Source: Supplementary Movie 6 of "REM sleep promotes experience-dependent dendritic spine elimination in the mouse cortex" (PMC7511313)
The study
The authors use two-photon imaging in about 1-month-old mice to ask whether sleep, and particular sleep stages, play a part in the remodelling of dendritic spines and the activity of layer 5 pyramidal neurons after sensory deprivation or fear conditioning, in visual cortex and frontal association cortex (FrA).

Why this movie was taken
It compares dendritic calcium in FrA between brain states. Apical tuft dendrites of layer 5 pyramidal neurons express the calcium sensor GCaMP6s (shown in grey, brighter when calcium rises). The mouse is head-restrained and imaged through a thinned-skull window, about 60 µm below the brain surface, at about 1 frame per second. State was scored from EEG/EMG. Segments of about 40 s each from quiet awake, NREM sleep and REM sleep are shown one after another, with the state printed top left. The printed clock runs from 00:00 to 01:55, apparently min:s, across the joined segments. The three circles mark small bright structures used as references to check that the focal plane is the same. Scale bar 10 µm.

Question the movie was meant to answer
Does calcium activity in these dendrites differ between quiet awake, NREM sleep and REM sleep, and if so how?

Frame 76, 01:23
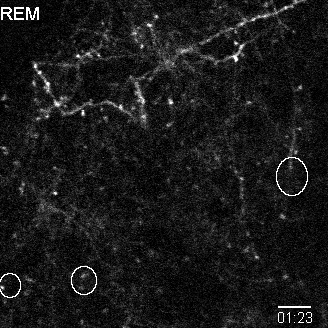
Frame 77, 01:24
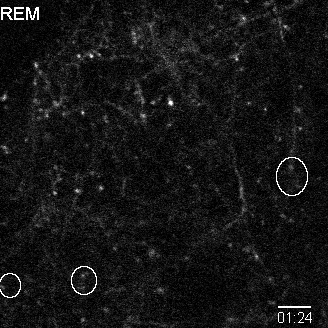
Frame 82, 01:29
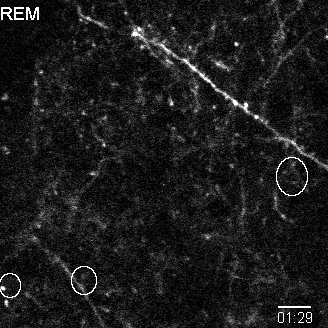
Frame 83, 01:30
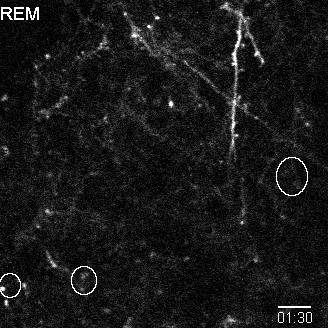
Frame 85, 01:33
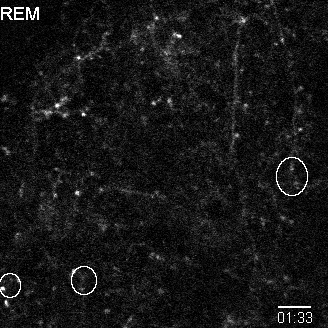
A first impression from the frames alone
A cluster of spines flickers for about 20 s on one bend before that bend becomes the start and last holdout of the longest calcium plateau. Compact spots at nearly the same places on the bend are lit at 01:23, 01:24, 01:35, 01:40, 01:42 and 01:43, while the shaft is faint or only weakly traced. The upper end is lit at 01:30, before the branch fills at 01:32. The branch refills at 01:45. From 01:49 to 01:55 the bend stays brightest while the lower-left stretch fades. So one spot has repeated spine signals, the earlier onset at 01:30 and the slowest decay. The notes treat the spine signals and the plateau separately and do not link them as a history of one site. Inference: clustered, repeated synaptic input may prime a local NMDA-type plateau in REM, which would be a natural place for selective spine strengthening or pruning. Alternatives: bright spines left over from the 01:32 event, a spiny bend lying best in the focal plane, or brighter indicator in these spines.

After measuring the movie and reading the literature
Spine flicker not shown to start calcium glow
In one sleeping mouse, one bend of one dendrite held its calcium glow longest and carried an unusually flickery spine, but a single film with one such glow does not show that the flicker came first for a reason.

Whether spine input starts the late glow is untested here: that needs faster volumetric imaging and a structural channel. The timing tests I could run on these spines showed no lead. All that follows concerns one branch and one late glow in one 35-frame REM segment.

Part of the reader's history is real. From frame 101 to 105 the tip keeps 85% of its signal and the bend 74%, but the vertical stretch 39% and the lower-left 24%; upper values are partly clipped and a reference spot is stable. The knee spine lights alone, for example in 87 and 89, and is joint first of 144 recurrent spot sites for switching on (5 times).

The joined story is weaker. Only 1 of 5 bend spines is clearly independent; the other 4 follow the shaft (r 0.87-0.94) without leading it. Frames 76-77 follow the field-wide event at 75. In 92-95 the shaft is itself two to four times its resting level. Some frame-87 spots lie off the branch. The upper end leads in 1 of 3 fills.

Flicker is not special to this bend: 24 of 144 sites switch on three times or more, though 0 of 90 do in the V1 movie. Knee events precede shaft onsets no sooner than chance, with only four onsets. Tiles rich in early spots are brighter later (rho 0.64), but the reversed relation is as strong (0.64; V1 0.63 and 0.60), as a fixed site property would give.

Measurements against my reading: bend spot density exceeds 99% of tiles, and low sustained rises are followed by onsets somewhat more often than other quiet windows, 12 of 46 against 532 of 3734, and 18 of 99 against 244 of 2075 in V1. The points overlap, so this is a lead, not proof.

The open fragment is the bend's rise in 92-95, with the vertical stretch flat. It happened once, starts at a 3.7-pixel jump when a reference spot dims, and may be the start of the same event.

The paper scores only events in spine and shaft together; Figs 5 and 6 show longer, MK801-sensitive REM events but no such site history. Branch-specific calcium outlasting a wider event by up to seconds, and independent spine activity, are reported in awake motor cortex (PMC6821494). The late glow is best read as one REM example of that kind (inference).

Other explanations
1. Clustered local input primes a local NMDA-type plateau: about 12%. For: bend shaft and S3/S4 raised in 92-95 before the fill at 96; low rises are weakly enriched before onsets in both movies. Against: one usable sequence; no spine lead; in the automatic onset test none of 4 bend points scored a distinct pre-rise, and one simply started at 92 and ran to the end, so 92-95 may be the start of the same event. That test is weak here because rest levels include plateau frames.
2. A small focus change at the 91/92 jump produces the 92-95 rise: about 10%. For: 3.7 px jump, reference spot 81 to 65, upper-left pattern without the branch r 0.86 against 0.93 odd/even. Against: neighbouring thin processes keep their brightness.
3. Boutons or spines of other neurites: contributes; at least two frame-87 spots are off the branch, and other dendrites are lit nearby in 75-76, 92 and 98.
4. Left-over calcium: explains 76-77, not 87, 89 or 92-95.
5. Lower-left fading is focus loss: unlikely within 100-105.

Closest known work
PMC6821494 (opened; Kerlin 2019): independent spine activity, and in L5 tuft of motor cortex branch-specific sustained calcium beginning with a multi-branch event and outlasting it by hundreds of ms up to several seconds, likened to post-plateau potentials. Same: one stretch stays lit after wider activity; spines act alone. Different: awake task, 15 Hz, volumetric. Left as new: one REM example in frontal association cortex with a preceding local rise, unproven.
PMC7511313 (source, opened): longer REM dendritic spikes, MK801-sensitive; no site history.
Li et al. 2017 and Cichon and Gan 2015: seen only as cited in the source; ids tried, PMC5535798 and PMC4476301, not readable.
PMC5612962 (abstract only): dendritic population calcium and spindle-range sleep oscillations.
PMC7449969, PMC4844677, PMC10354808 (abstracts only): clustered-spine and NMDA cooperation in uncaging or models.

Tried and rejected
Circular-shift wait test: no lead (P = 0.8, 4 onsets). Lag correlation: peak at 0 for S2-S5, flat for the knee spine. Early-spot prediction of later signal (rho 0.67, 0.59): not accepted because the time-reversed control is as strong. My earlier count of recurring spots (144 of 357) does not measure flicker, since steady spots also recur; replaced by switch counts, which rank the knee spine joint first and went against my first reading. Pre-rise test over many shaft points: weakly positive, main 7 of 183 onsets against 3.1 expected, movie 5 20 of 96 against 8.5; points are not independent, and at least two of the main-movie cases lie on this same branch. Detector in other states: about 10.8 spots per frame awake and 10.5 NREM, against about 41 in REM (1425 in 35 frames). Plateau-duration ranking: unusable. Duplicate REM frames: none.

